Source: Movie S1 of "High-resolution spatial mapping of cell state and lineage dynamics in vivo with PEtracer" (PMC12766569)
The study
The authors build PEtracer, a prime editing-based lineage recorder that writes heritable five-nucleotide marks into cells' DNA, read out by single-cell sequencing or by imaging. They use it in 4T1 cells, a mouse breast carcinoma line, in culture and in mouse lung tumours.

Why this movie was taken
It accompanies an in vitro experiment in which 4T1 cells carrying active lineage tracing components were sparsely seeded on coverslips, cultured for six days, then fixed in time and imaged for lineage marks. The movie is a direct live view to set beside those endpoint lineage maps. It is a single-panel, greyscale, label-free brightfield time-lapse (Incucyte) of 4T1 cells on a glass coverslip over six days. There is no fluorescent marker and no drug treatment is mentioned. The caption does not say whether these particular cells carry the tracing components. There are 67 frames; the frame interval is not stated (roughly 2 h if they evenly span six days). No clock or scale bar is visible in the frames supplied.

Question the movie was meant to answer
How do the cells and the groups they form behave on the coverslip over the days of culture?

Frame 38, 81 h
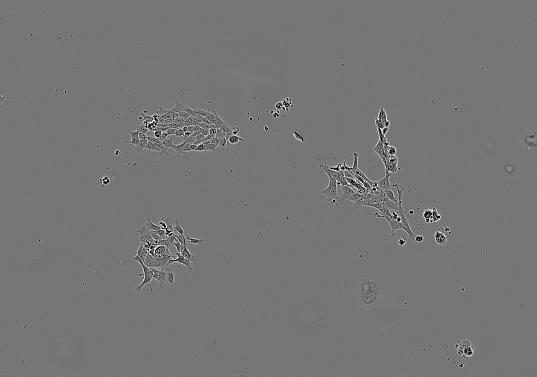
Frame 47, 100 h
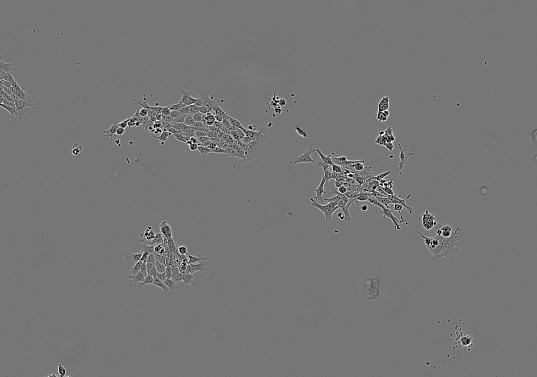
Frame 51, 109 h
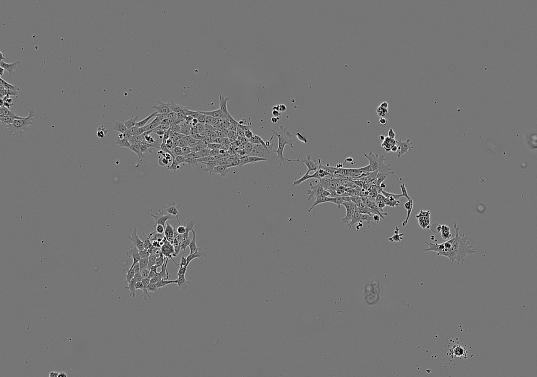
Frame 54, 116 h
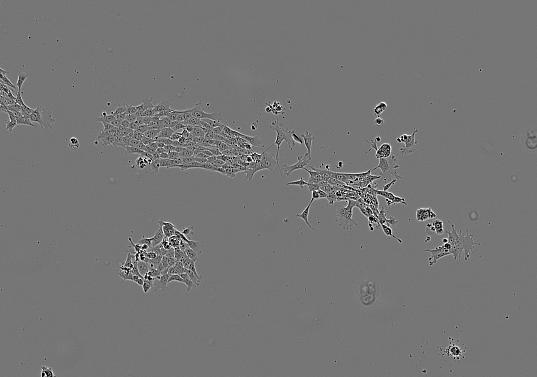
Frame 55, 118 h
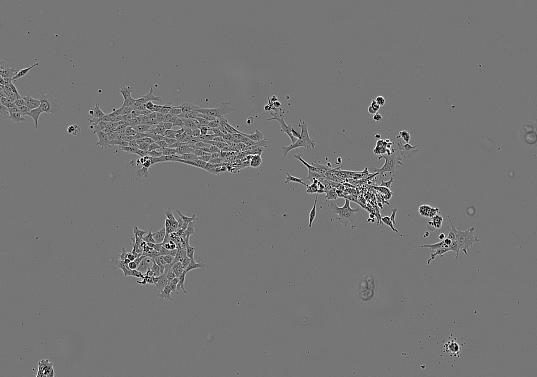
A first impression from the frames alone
Blebbed, lobed cells that look apoptotic repeatedly spread again. Seen: the right-hand ball is lobed or rounded at 76-89 h, then flattens into a spread group by 94-98 h. The compact group above the central island is lobed at 122-127 h and has long arms by 131-137 h. The lower-right cell looks fragmented at 22 h, then is spread or crawling by 28-41 h. The notes corrected their death calls one by one but did not treat the recurrence as a pattern. Inference: this may be recovery after apoptotic commitment (anastasis), or harmless blebbing and poor adhesion in compact aggregates. Anastasis is known in other cells and can leave DNA damage, which would matter for a DNA-based recorder.

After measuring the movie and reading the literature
Two lobed cell clumps flatten; recovery from death unshown
Of four lumpy, dying-looking bodies in a breast cancer cell culture, two were clusters that had formed from spread cells and spread again, one never flattened, and one shed fragments and moved on, so none is shown to have come back from cell death.

The deciding test cannot be run: the movie has no caspase, viability or nuclear marker, and frames lie about 2.2 h apart. What can be asked is whether the same body looks apoptotic and then spreads. The three named places contain four bodies. Three of four spread at some time; recovery from apoptosis is demonstrated in none.

At the right there are two balls. A spread chain of about three cells folds into the larger, A, at frame 31. It elongates at frames 43-45 and is a ball again by 47. The smaller, B, stays compact from frame 28 to 56. The lasting flat cell probably came from the central island: a bead-carrying tether touches A at frames 40-42, remains joined to 45 and breaks at 46; the beads then lie on the flat cell beside two still-round balls. Its outline overlaps A for some frames, so this origin is inferred.

The group above the island is visibly several polygonal cells before it looks lobed. It grows from 331 to 610 px over frames 57-61 as arms extend, while dark beads on it stay beads. So two of four bodies are best read as clusters that compact and spread.

The lower-right cell is the only fair candidate. At frame 11 fragments lie beside an intact round body, which then moves away with debris. A dead partner, or one cell shedding blebs, fit about equally. No second cell is clear at frames 8-10, which counts against the partner. Focus loss adds to the flattening; the spindle at frames 28-30 is real. From 36 to 66 it is rounded in debris wherever displayed.

Two measurements limit this reading. Clusters are far less dense than one death-like ball (dark fraction 0.29-0.45 against 0.64-0.83), but the debris-ringed lower-right body also scores low (0.19-0.24), so low density does not prove life. Of four dense tracks none spread while followed, but they are short, and two may be one body.

Nearest known work: sparse 4T1 move in loose, tethered, merging clusters. Non-apoptotic blebbing is known elsewhere, and published recovery from apoptosis uses an inducer and a caspase reporter. The source paper cites the movie for motility and intermixing; Fig. 3 shows lineage maps; the Fig. S8 image could not be opened.

What remains is modest: two clusters in one movie cycled between ball and sheet. Cause, viability and any effect on DNA or the recorder are untested.

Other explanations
1. Newcomer, right-hand flat cell (1 event): favoured, about 0.75. Tether and bead pair from the island, f40-47. Against: A itself elongates at f43-45, outlines overlap at f43-46, so the identity is inferred. For Above about 0.1: flat cells pass at f50-60, but the group spreads in place.
2. Lower right (1 cell): a partner cell died and an intact cell moved on with debris. For: doublet-like outline f7; fragments beside, not instead of, a round body at f11. Against: one clear round body only at f8-10, and the body's footprint is not halved. About 0.5.
3. Lower right: one cell shed blebs or fragments without executing apoptosis. For: single body at f8-10. Against: the burst at f11 is large. About 0.4.
4. Anastasis proper. Needs caspase activation and then survival of the same cell; neither was testable. 0 of 4 demonstrated. About 0.07 at lower right, 0.03 at each cluster.
5. Focus: explains part of the lower-right flattening, not the spindle at f28-30 or the arms at f61.

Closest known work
Nearest: PMC5862898 (opened, passages): sparse 4T1 move as loose tethered clusters formed by division and merging. Same line, tethers and clusters; ball-to-flat cycles are not described in the passages read. What is left as new is only that 2 clusters here compacted and spread, with no mechanism.
PMC6414319 (opened, passages): dynamic non-apoptotic versus apoptotic blebbing in freshly plated human stem cells, told apart with caspase and mitochondrial dyes; different cells and time scale.
PMC6170572 (opened, passages): anastasis review; HeLa recovery after an inducer is removed, with caspase sensors, and fragments that rejoin. Here no inducer or sensor, and no visible rejoining.
PMC10290709 (opened, passages): caspase reporter in BT474 and MDA-MB-231; shrunken reporter-positive cells recover after drug; about 2% positive after mock treatment, so unprompted low-level reporter activity is already on record.
PMC12442610 (abstract only): active wetting of breast cancer spheroids; kindred spreading.

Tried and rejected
Global phase correlation drifted with growth; rod tracking gave jitter, but the shifted crops cut off objects. Low-threshold segmentation merged clusters with islands; watershed failed where bodies touched (Above f62-65, A46, B46-50), so those areas are not used. Density as a death test was rejected as general proof because it misses the lower-right debris-ringed body. Automatic tracking of dense bodies gave only 4 short tracks, so my earlier sentence that dead-looking bodies stay dead is withdrawn. Bleb counting not attempted: lobes are 2-4 px. Contact-triggered spreading not adopted (1 event).

